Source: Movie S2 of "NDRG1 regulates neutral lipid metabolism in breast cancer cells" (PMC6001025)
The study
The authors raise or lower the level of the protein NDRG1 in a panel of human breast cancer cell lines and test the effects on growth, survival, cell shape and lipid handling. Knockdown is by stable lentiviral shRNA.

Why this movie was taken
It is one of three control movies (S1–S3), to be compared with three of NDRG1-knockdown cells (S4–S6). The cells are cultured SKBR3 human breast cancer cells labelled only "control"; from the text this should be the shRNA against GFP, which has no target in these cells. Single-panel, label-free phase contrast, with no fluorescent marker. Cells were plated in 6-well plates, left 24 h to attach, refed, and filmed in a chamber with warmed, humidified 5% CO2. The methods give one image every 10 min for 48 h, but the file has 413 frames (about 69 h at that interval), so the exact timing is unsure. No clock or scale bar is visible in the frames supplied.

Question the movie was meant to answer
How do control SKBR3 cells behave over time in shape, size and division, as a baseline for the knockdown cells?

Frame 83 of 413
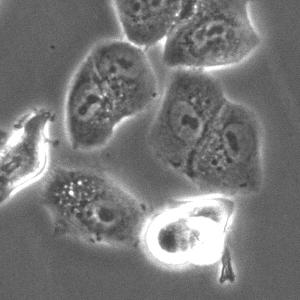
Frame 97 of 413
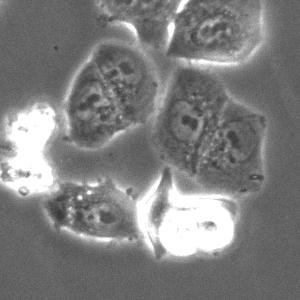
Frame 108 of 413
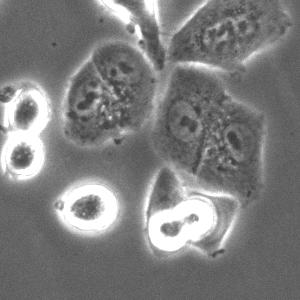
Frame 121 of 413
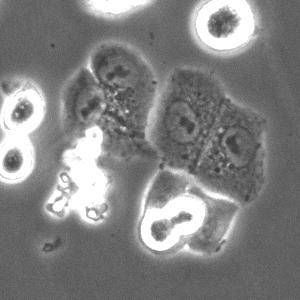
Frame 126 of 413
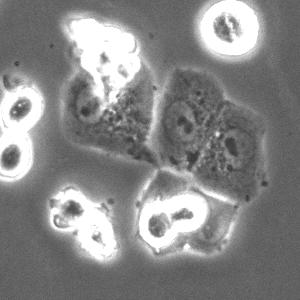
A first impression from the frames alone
A cell that stays rounded for most of the movie appears to divide without ever flattening. Seen: one of the rounded bodies left after the lower-cluster divisions keeps a bright sphere-like form in every sheet tile up to about frame 376. It then elongates at 377, becomes bright blebbing masses, and is smaller and smooth by 388. All other tracked daughters flatten or thin clearly by the end. Known: attached epithelial cells usually need spreading and integrin signalling to pass G1. Inference: HER2 amplification may let this cell cycle without spreading, or a neighbour's surface may supply enough adhesion. A very long mitotic arrest ending in slippage or fragmentation is the main rival. If true, 'round' in this line does not mean mitotic or dying, which matters for scoring the knockdown movies.

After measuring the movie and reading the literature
A control cell divides again without ever flattening
One control breast cancer cell stayed ball-shaped on its flat neighbours for about 290 frames and then appeared to divide, so a long-lasting round shape in this line need not mean that a cell is dividing or dying; the paper describes such behaviour only for NDRG1-knockdown cells.

Two things could not be tested: the movie has no DNA marker, and the lower half of the cell is outside the field when it divides. What follows concerns 1 control cell.

SKBR3 cells normally flatten after division and round up only to divide again. In the lower cluster one cell divides at frames 47-48 and its neighbour at about 87-90. Two flat cells and two joined bright spheres result. One sphere flattens; the other stays round above its neighbours. Its halo radius is about 24 px over 150-213 and 23.0-23.7 px over 220-250. Once the field edge cuts it, every upward ray still crosses bright halo in 120 of 120 frames to 376, while the same kind of test falls from 1.0 to 0.15 as its partner flattens. At 378-380 it becomes two blebbing masses; by 384 one is a smooth round body that lasts to the end, the other lying at the edge. 

Division is the best reading, because a spread relative, A, passes through the same stage at 339-340. Long mitotic arrest fits poorly: cells here take about 8-10 frames from rounding to cleavage, and mitotic cells measure 28-30 px. The late radius rises toward 27 px, but by a biased method, so growth is not claimed. The interval, about 290 frames, equals A's. The mother is likely, not certain; the alternative lengthens the round period.

Other movies limit the claim. No full round-to-round cycle was found in the 5 opened. In knockdown S6 a cell that was partly flat at 42-105 became round and divided at about 344. In control S3 a cell stayed round from 1 to 413 without a division in the sampled tiles. In S1 a half-round cell flattened before dividing. S4 and S5 were not traced.

The paper reports 'a round morphology throughout the cell cycle' for knockdown cells and contrasts it with flattening controls. By eye, Fig. 3d prints this movie with axes exchanged, and this cell is there unmarked. The supplement passages read and the tables add nothing on it. Growth without matrix attachment is known for HER2-positive breast cancer cells.

So the observation stands, and in this cell a round shape probably was not mitosis or death. HER2 or a neighbour as the cause is untested. This is a single-cell exception to the paper's contrast, useful for scoring. A DNA reporter in a wider field, with counts in both arms, would settle it.

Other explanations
1. Very long mitotic arrest ending in slippage or fragmentation (about 9%). For: round and bright throughout; by 341-376 the arc radius (27-27.6 px) approaches that of mitotic cells, so the last part could be mitosis. Against: it began as one of two spheres just after a division; it is about 24 px for most of the period against 28-30 px in mitosis; others spend about 8-10 frames rounded before cleavage. Chromosomes are not resolved.

2. Death or blebbing, not division, at 377-382 (about 6%). For: strong blebbing, partly out of field. Against: two masses, brief, smooth afterwards, like A.

3. Identity swap (about 25% for which mother, under 5% for the conclusion). Frames 80-92 are crowded and the cell jumps at 213-216. Both mothers give a long round period, and only one sphere remains after about 165.

4. Cell-in-cell (entosis) division (about 5%). For: a flat neighbour partly surrounds it at 215-236. Against: a broad full halo and free movement over several cells; one focal plane cannot settle it.

5. Leaky or mislabelled line (not testable). Other cells in the field flatten.

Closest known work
Nearest, PMC6001025 (opened): same line and experiment; round throughout the cycle, but stated for knockdown and contrasted with controls. Left as new: one control cell that breaks the contrast.

PMC5739645 (opened, passages only): HER2-positive breast cancer cells survive and grow detached from matrix, needing Mek-driven ErbB2. Differs: population assays of detached cells in other lines, not one cell followed on a monolayer. 

PMC3741384 (abstract in search only): cells with a defective G1 checkpoint go through several cycles in suspension; cytokinesis is incomplete there. 

PMC2820017 (abstract only): aggregation in suspension promotes tumour cell survival and proliferation; resembles support from a neighbour. 

PMC5505699 (abstract only): mitotic deadhesion can drive entosis; a rival, not shown here.

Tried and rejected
Trackers: wrong seed; worked for 142-214 then jumped; worked for 215-256 only; worked for 150-213, later rows discarded as another position. Arc tracker: bright-ray count kept for 257-376; its radii are biased, its fits to A failed, and its rows after 376 are off target and discarded. Dark-core area varied about 215-450 px with focus and shape and gives no growth trend. Core texture did not resolve a nucleus or metaphase plate. My first reading of S6 as a full match was withdrawn after denser frames showed partial flattening at 42-105. A search for unequal spreading of sisters found nothing close.

